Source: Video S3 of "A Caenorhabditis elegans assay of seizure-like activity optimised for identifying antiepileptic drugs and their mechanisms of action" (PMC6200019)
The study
The authors develop a liquid-droplet assay in which C. elegans mutants are exposed to the convulsant pentylenetetrazol and candidate antiepileptic drugs, and they assess motility separately.

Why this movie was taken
It is an example from the motility assay, most likely a wild type N2 worm in a droplet of Dent's Ringer solution with 0.1% bovine serum albumin, apparently without drug (not stated). In this assay, movements are scored for 1 min after 10 min of acclimatisation; one thrash is a head to tail sinusoidal movement. Single panel, transmitted light through a stereomicroscope, no fluorescent marker. No labels, clock or scale bar; frame interval and scale are not given.

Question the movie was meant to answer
How does this worm move in liquid, which body parts take part, and how regular is the movement over time?

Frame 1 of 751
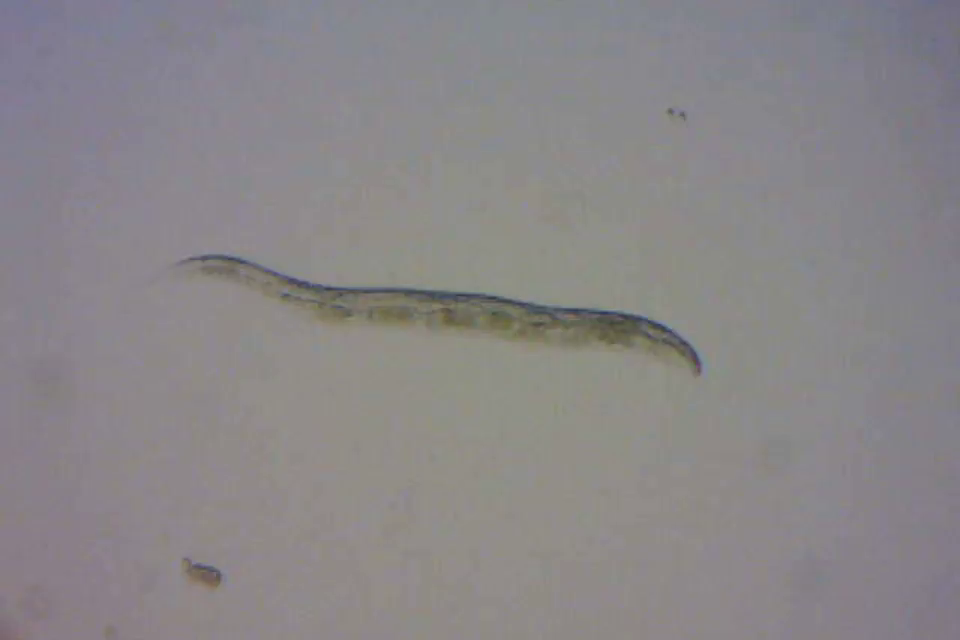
The system is a single *C. elegans*, probably an adult and perhaps wild type, whose neuromuscular circuit must turn nerve activity into alternating bends without a surface to push on. Four strips of body-wall muscle run lengthwise, two dorsal and two ventral. From other work, cholinergic motor neurons contract the muscle on one side while also driving GABA neurons that relax the opposite side; GABA acts through the UNC-49 receptor. Stretch feedback and coupling between neighbouring segments help pass each bend along the body. In liquid, low resistance gives faster, longer bends than crawling on agar, so thrash rate and regularity report on the balance of excitation and inhibition, which convulsants and antiepileptic drugs shift.

At this moment the worm is nearly extended, with no deep body bend. The blunter end, probably the head, and the finely tapered tail both flex toward the same side, while a shallow opposite curve lies between the tail and midbody. The balance between opposing muscles therefore differs along the body, although tension shared by both sides would not show as a bend. The dark patches in the trunk are probably gut contents and granules, perhaps with eggs. This could be the passage between two opposite thrashes or a pause; one frame cannot distinguish them, or show rhythm.

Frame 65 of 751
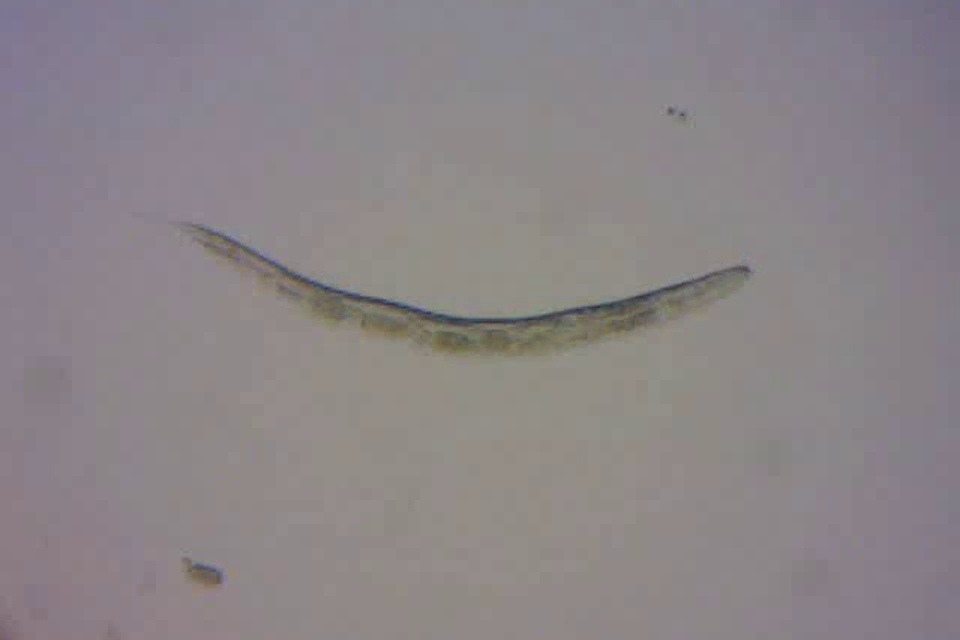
The worm's motor circuit has switched the active side, in one hesitant stroke. The blunt end, which first flexed one way, straightens and then swings to the opposite side, and the trunk ends in one shallow C with its deepest curve at midbody. Muscle on the inner side of the C is now probably shortened by cholinergic drive while GABA relaxes the outer side, so opposing muscle groups are still being used in turn. This rules out lasting paralysis or a fixed contraction.

The new curve is strongest near the head before it centres on midbody, as expected if bending spreads backward. The path is not smooth: the midbody curves slightly, flattens, then curves again, and the posture changes gradually enough to exclude hidden strokes. As it flattens, the worm shortens by nearly a tenth within about eight frames, then lengthens again as the C forms. Bending alone should not change length along the midline, so opposing muscles may have briefly contracted together; a tilted body could also look shorter. The tail flexes less than the head and its hook is lost by the end. The worm has hardly travelled, so this bending produces little net propulsion so far.

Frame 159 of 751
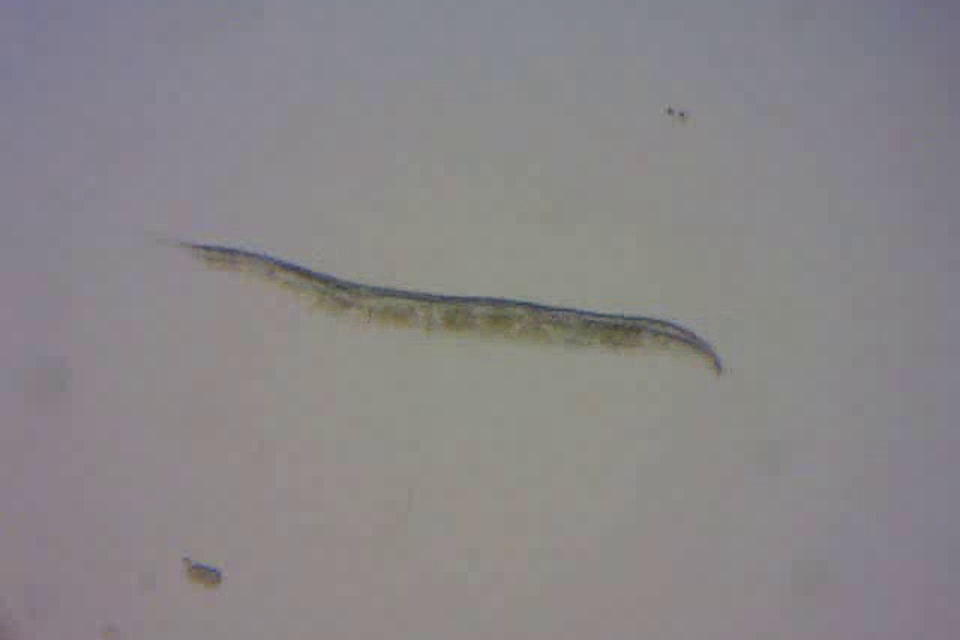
The worm's circuit first relaxes and rebuilds the C, then reverses the head while the trunk only straightens. The nose tips part of the way over and the anterior bend fades, but the midbody stays curved; the C then deepens, with the head swung back to its side. Next the head flips to the opposite side within about ten frames, just as the C loses much of its depth, and head flexion goes on sharpening. What remains of the C lies further back, in the posterior trunk. This strengthens the case for reversals starting in the head.

The midbody varies only between curved one way and nearly straight, and no opposite bend occurs there at any moment, so opposite muscle drive is weak or late in the trunk. The worm also shortens as the C eases and is longest when the C is deepest, by more than a tenth, repeating the earlier pairing; muscle tone on both sides may therefore rise and fall together with the bends. The tail hooks strongly early, then relaxes, only loosely tied to the head. The aborted first reversal shows uneven rhythm, and the head's flexing alone generates little thrust.

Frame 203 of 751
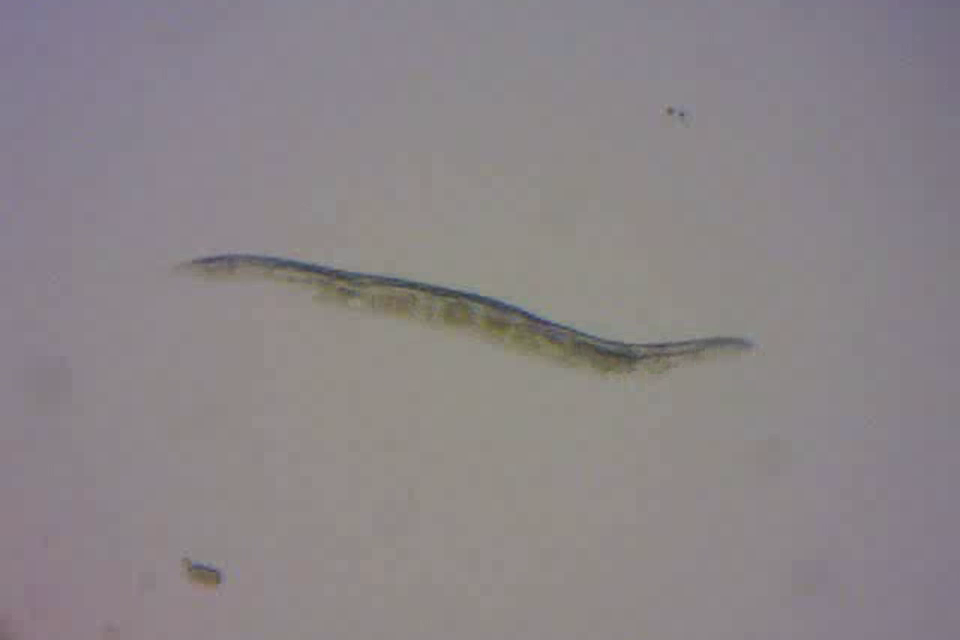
The worm straightens almost completely, then its circuit reverses the head bend, and this time the midbody takes part in the opposite sense. The head holds its flexion while the remnant of the earlier C lies in the posterior third. The trunk and posterior body then straighten with only the nose still tipped over, and the worm is again short, its gut patches drawn together. The head then swings to the other side over about ten frames as the worm lengthens, and its bend deepens just behind the presumed pharynx, leaving a shallow S: the neck curves one way, the midbody gently the other. This revises my earlier view that the midbody only curves one way or straightens.

The midbody curve matches the head's former bend, but no bend is seen passing through the neck; the midbody curves only after the whole trunk has been nearly straight. Local activation of midbody muscle is therefore as likely as backward passage. Opposing muscles probably contract together in the short, straight phase, and inhibition then releases one side at the neck, though tilt remains an alternative for the shortening. The long hold followed by a quick flip shows uneven timing, with no stroke in between. Net travel remains negligible.

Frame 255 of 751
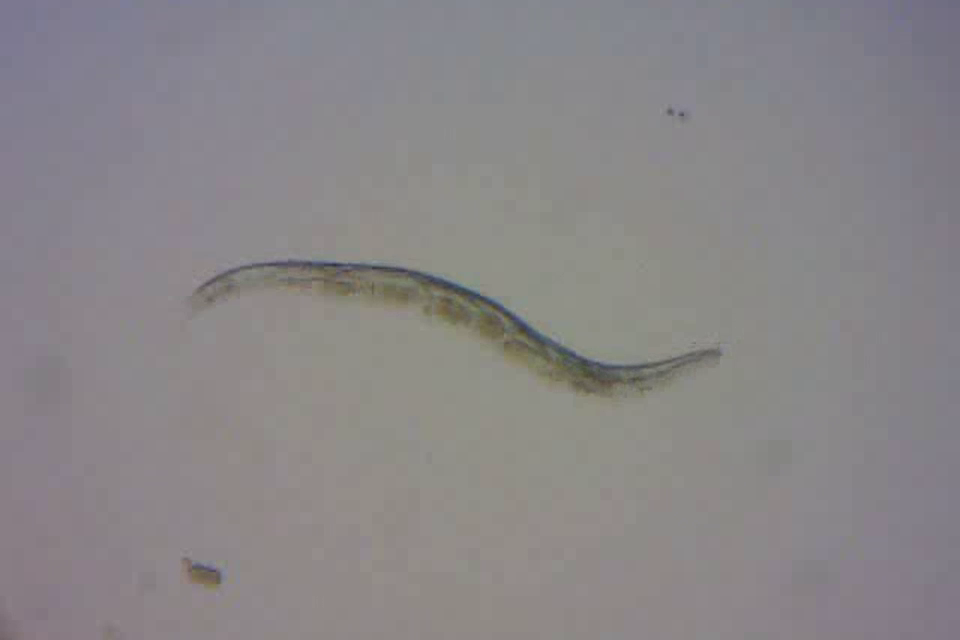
The worm's circuit now holds an S-shaped posture and deepens it, without passing it along as a wave. The neck bend stays just behind the presumed pharynx, while the midbody bend to the opposite side grows, easing once before reaching its deepest; the tail curves with the midbody. Muscle on opposite sides is therefore probably active in neighbouring regions together, with each region's opposing muscle relaxed enough to allow bending.

The nose behaves differently: it tips away from the neck bend, swings back, and wavers again without the neck following. From other work, head and neck muscles have finer motor control than the trunk, so small nose movements need not launch a body bend. This tempers my earlier view that head reversals spread backward: some evidently stay local.

No thrash occurs: the posture changes smoothly, with no reversal of the neck or midbody, and the worm stays in place. This is a held posture rather than regular swimming.

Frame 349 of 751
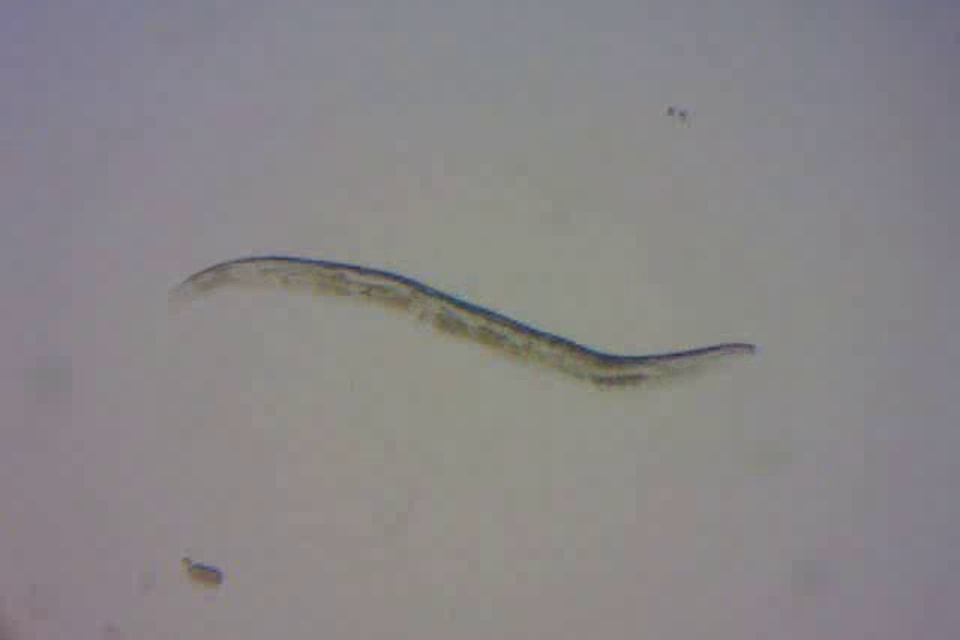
The worm's circuit keeps the S-shaped posture without a break, deepens it to its maximum, then lets it slacken. Over most of the interval the nose swings back and forth across the neck bend. The midbody bend mostly deepens as the nose drops and eases as it lifts, so head and midbody look partly linked. This weakens my view that the nose movements stay purely local. At the end, neck and midbody bends both flatten and the worm lengthens from head to tail, its gut patches spreading apart, without either bend reversing. Shortened muscle in both regions is therefore probably losing drive together, and the elastic cuticle and internal pressure could help straighten the body.

No neck or midbody reversal happens while the S is held, for about 140 frames since it first formed. In another clip from the same paper a worm thrashes about once every 18 frames, so if the two share a frame rate this worm has let roughly seven or eight strokes pass. That is sustained, unalternating muscle activity rather than wild-type swimming. The worm makes little net headway.

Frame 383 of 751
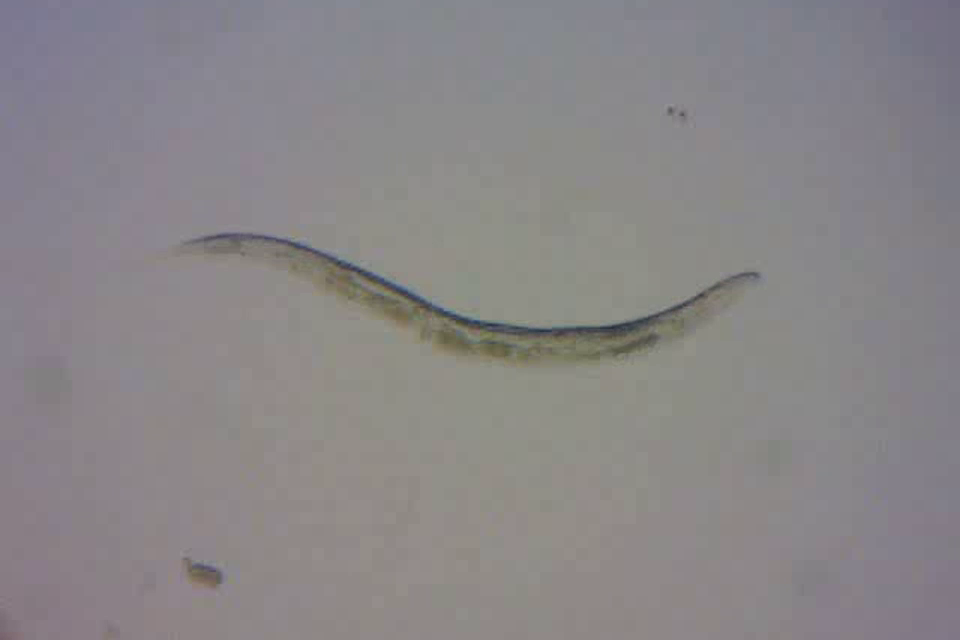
The worm's circuit now passes the held neck bend backward into the trunk, the clearest head-to-tail travel so far. At first the nose rises, dips and rises again over an almost fixed neck bend, supporting local control of the nose. The bend then broadens and deepens in steps. A dark patch inside the neck, initially at its deepest point, ends up on its front slope while the midbody curves the same way. The opposite bend retreats from midbody toward the tail.

Midbody muscle has therefore switched sides, probably through cholinergic drive with GABA release of its opponents and stretch feedback from the segment in front. The slackening I described earlier was probably a lull before this wave.

The worm keeps lengthening slightly as the wave advances, so muscle on the outer side of the bend is probably well relaxed. The change is gradual, with no hidden stroke, and fits a slow, intermittent wave. Net headway remains slight.

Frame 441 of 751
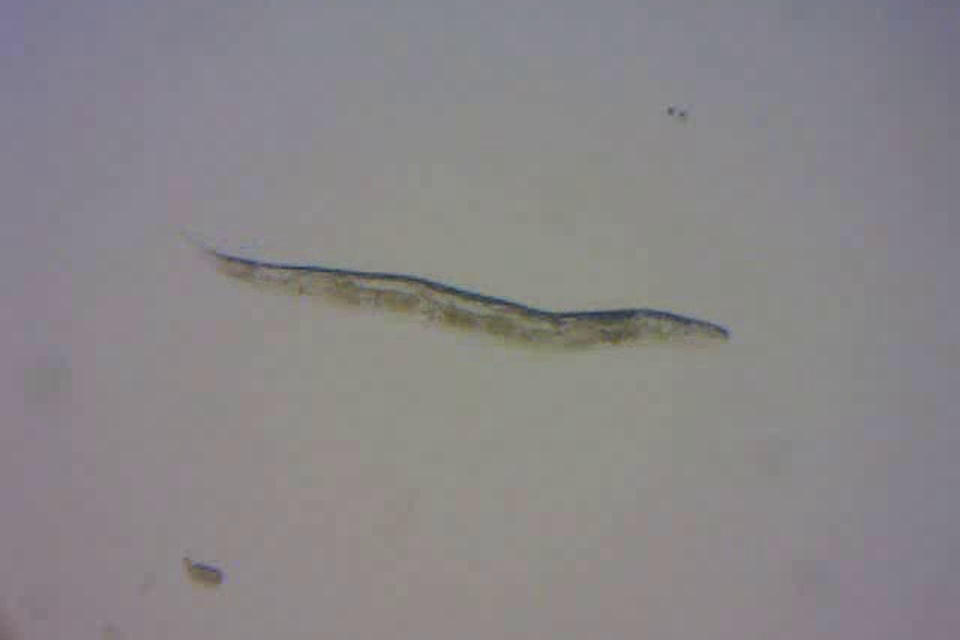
The worm's circuit carries the trunk bend a little further back, then the whole body abruptly shortens. The C first moves from the anterior trunk to midbody while the tail's counter-bend sharpens and the worm reaches its greatest length. Within about fourteen frames its visible outline then loses close to a fifth of that length: the gut patches draw together by about an eighth, the trunk thickens by about a tenth, and the nose and tail pull in while the C is still present. Only then does the C flatten, the nose tip over and the neck curve the new way, leaving a small kink just behind the neck as the tail tip flicks to the C's side.

Shortening with thickening is what opposing muscles would produce by contracting together at nearly constant volume. Tilt fits poorly, because the ends stay about as sharp. The backward wave is thus probably cut off by co-contraction. From other work, worms lacking GABA transmission occasionally shrink without stimulation (PMC7986531), and spontaneous shrinking is called a convulsion when cholinergic drive is excessive and GABA output falls (PMC2787625). Wild-type worms can shrink after harsh touch, so my wild-type assumption deserves caution without being ruled out. Net travel remains slight.

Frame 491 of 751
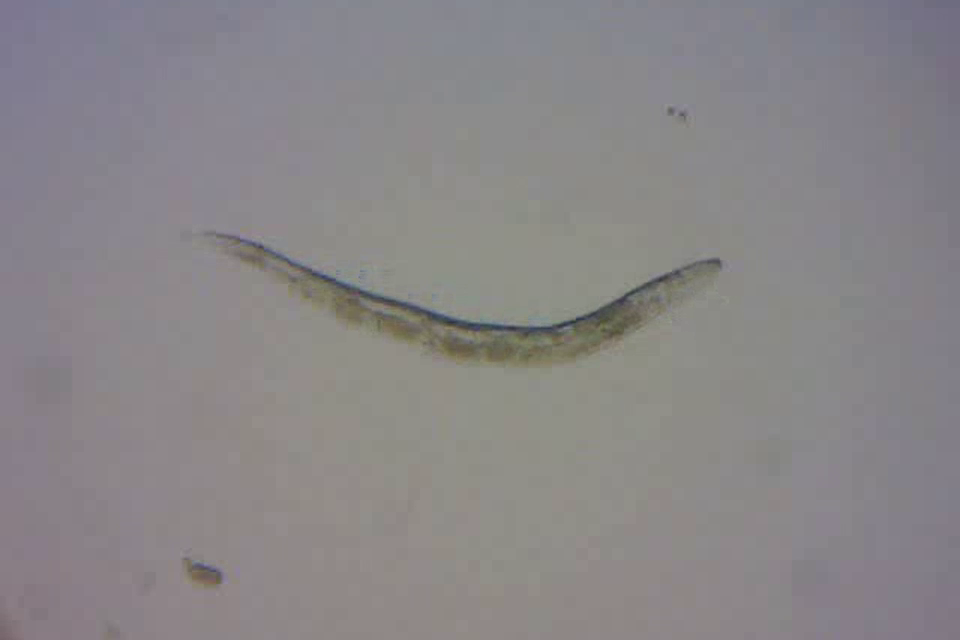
The worm's circuit abandons the new head bend and rebuilds the previous C, then extends it into the posterior body. The nose lifts first and the neck follows, deepening the curve from the surviving kink behind the neck, while the worm lengthens again. The nose then drops partway, and within about six frames the worm shortens once more, by somewhat under a tenth. The bend broadens backward, centring on midbody, and the opposite bend in the posterior third is replaced, leaving only a slight counter-curve near the tail, whose tip has lost its earlier flick.

The switch to the C's side in the posterior third comes mostly in the last step, after a long hold in front. Probably sustained cholinergic drive and stretch feedback finally recruit that muscle while GABA releases its opponents. The earlier wave was therefore interrupted and regrew.

The second shortening, with the trunk again stouter and its gut patches closer, makes brief co-contraction a recurring event. Here it leaves the C in place, so the two sides need not be driven equally. The false start at the head again points to irregular timing, and the worm still makes little headway.

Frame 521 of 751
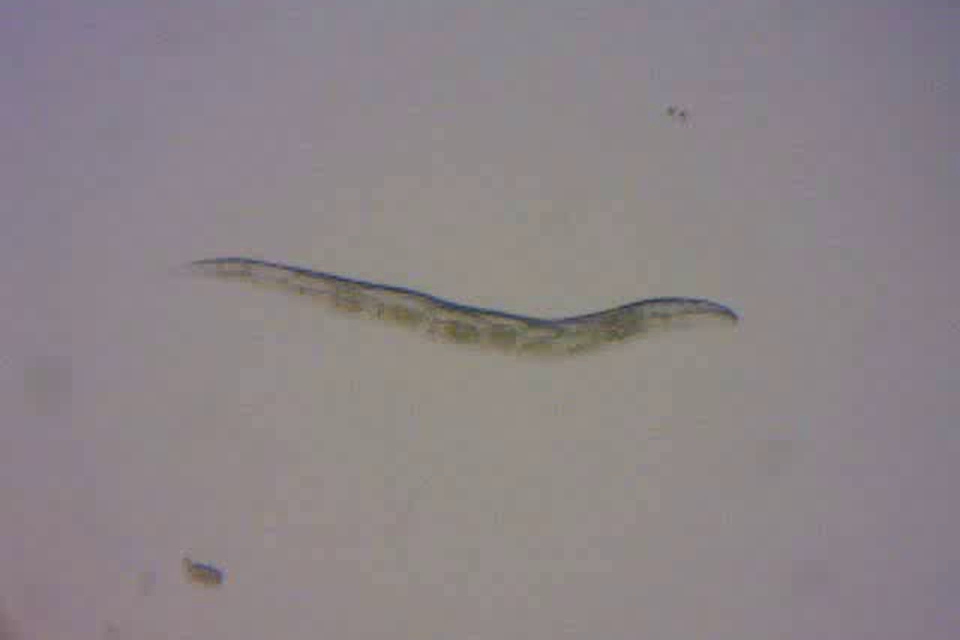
The worm's circuit holds the C, then releases it abruptly along much of the body while the head starts the opposite bend. At first the C deepens slightly as the tail end lifts. The nose then tips over, and within about ten frames the neck and posterior trunk both flatten. After that the posterior changes little while the head bend strengthens, leaving a remnant of the C just behind the neck.

The remnant stays near the same anterior trunk region instead of travelling to the tail, so the C collapses in place. My claim that it had extended into the posterior body overstated the recovery, because that curvature did not last. The worm, already short, shortens by a further twentieth as the C flattens and is at its stoutest, then recovers. Co-contraction, with the far side joining the side already active, could therefore flatten the C; loss of cholinergic drive on the C's side with elastic recoil is possible too, but would not by itself shorten the body.

This nearly repeats the earlier aborted head reversal, so the pattern may be recurrent but lopsided, with the midbody straightening without reversing. Net headway remains slight.

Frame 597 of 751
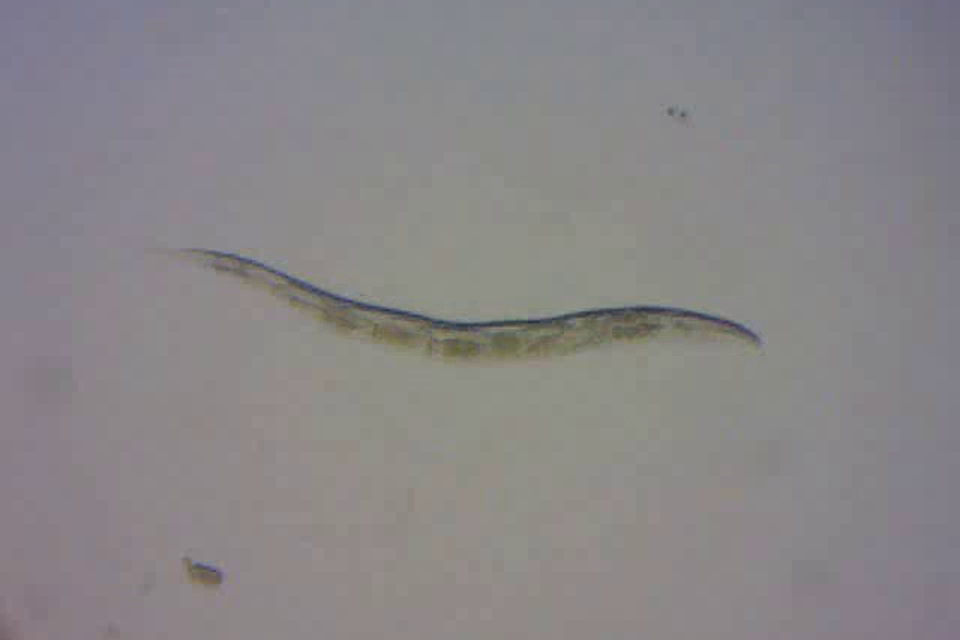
The worm's circuit now alternates repeatedly between a trunk C and an opposite head bend that never fully lets go. The C first rebuilds, then flattens as the head flexes; it partly returns, flattens again as the head hooks most sharply, and finally re-forms as the head opens. The tail end mostly lifts with the C and drops as the head flexes, so both ends and the trunk take part. At the sharpest hook the posterior gently arches the opposite way, so the midbody relaxes without fully reversing, but the posterior does reverse weakly.

The worm lengthens by about a tenth each time a strong C forms and shortens as much when it flattens and the head hooks. The flattening thus probably reflects tension on both sides of the trunk, not simple relaxation. The final C lies further back than before, centred on midbody, with the head bend extending into the anterior trunk, which fits backward passage through coupled cholinergic drive, GABA release and stretch feedback.

The two strong Cs lie about 60 frames apart with only a weak return between, and no faster stroke is hidden, so this is a slow, uneven and lopsided rhythm. Net travel remains slight.

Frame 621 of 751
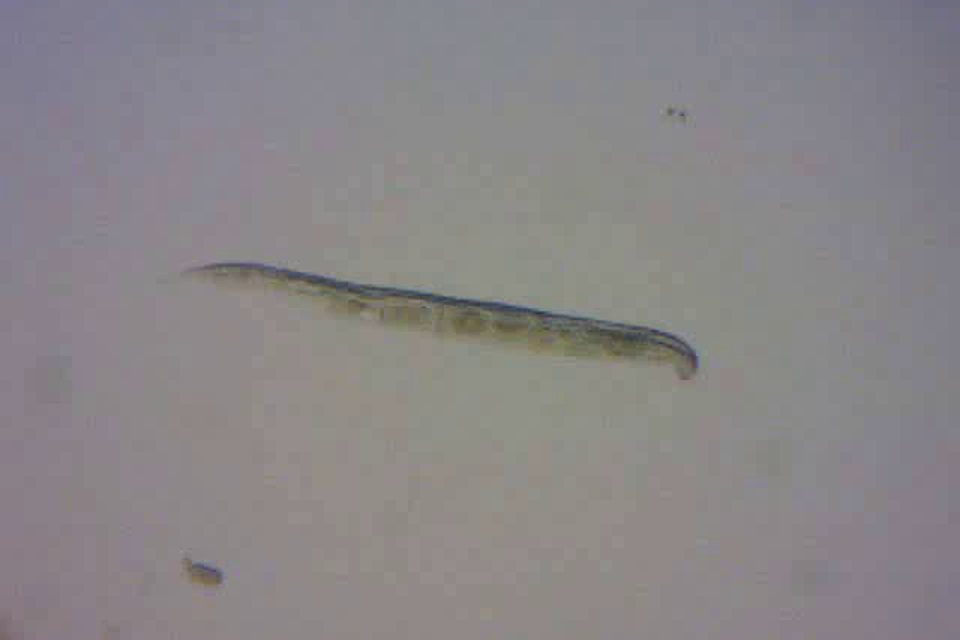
The worm's circuit lets the midbody C go in place as the body shortens, and puts its effort into the head. The C loses most of its depth in the first few frames, while the worm shortens by nearly a tenth. It hovers nearly flat with a slight partial return, and only then does the head bend sharpen quickly into a tight hook, as the posterior straightens and the tail end drops. The C does not run on to the tail, and the trunk does not take up the head's bend, so my reading of backward passage gains no support here.

Because shortening comes with the flattening, before the hook, opposing trunk muscles probably contract together, and the neck muscles then act largely alone on one side. The worm ends over a tenth shorter along its length, with its gut patches closer together and the trunk slightly wider, much as in the earlier abrupt shortening. This could come from weak GABA inhibition, but muscle activity is not imaged; some tilt of the hooked head could add to the apparent loss of length. The pause before the hook again shows uneven timing.

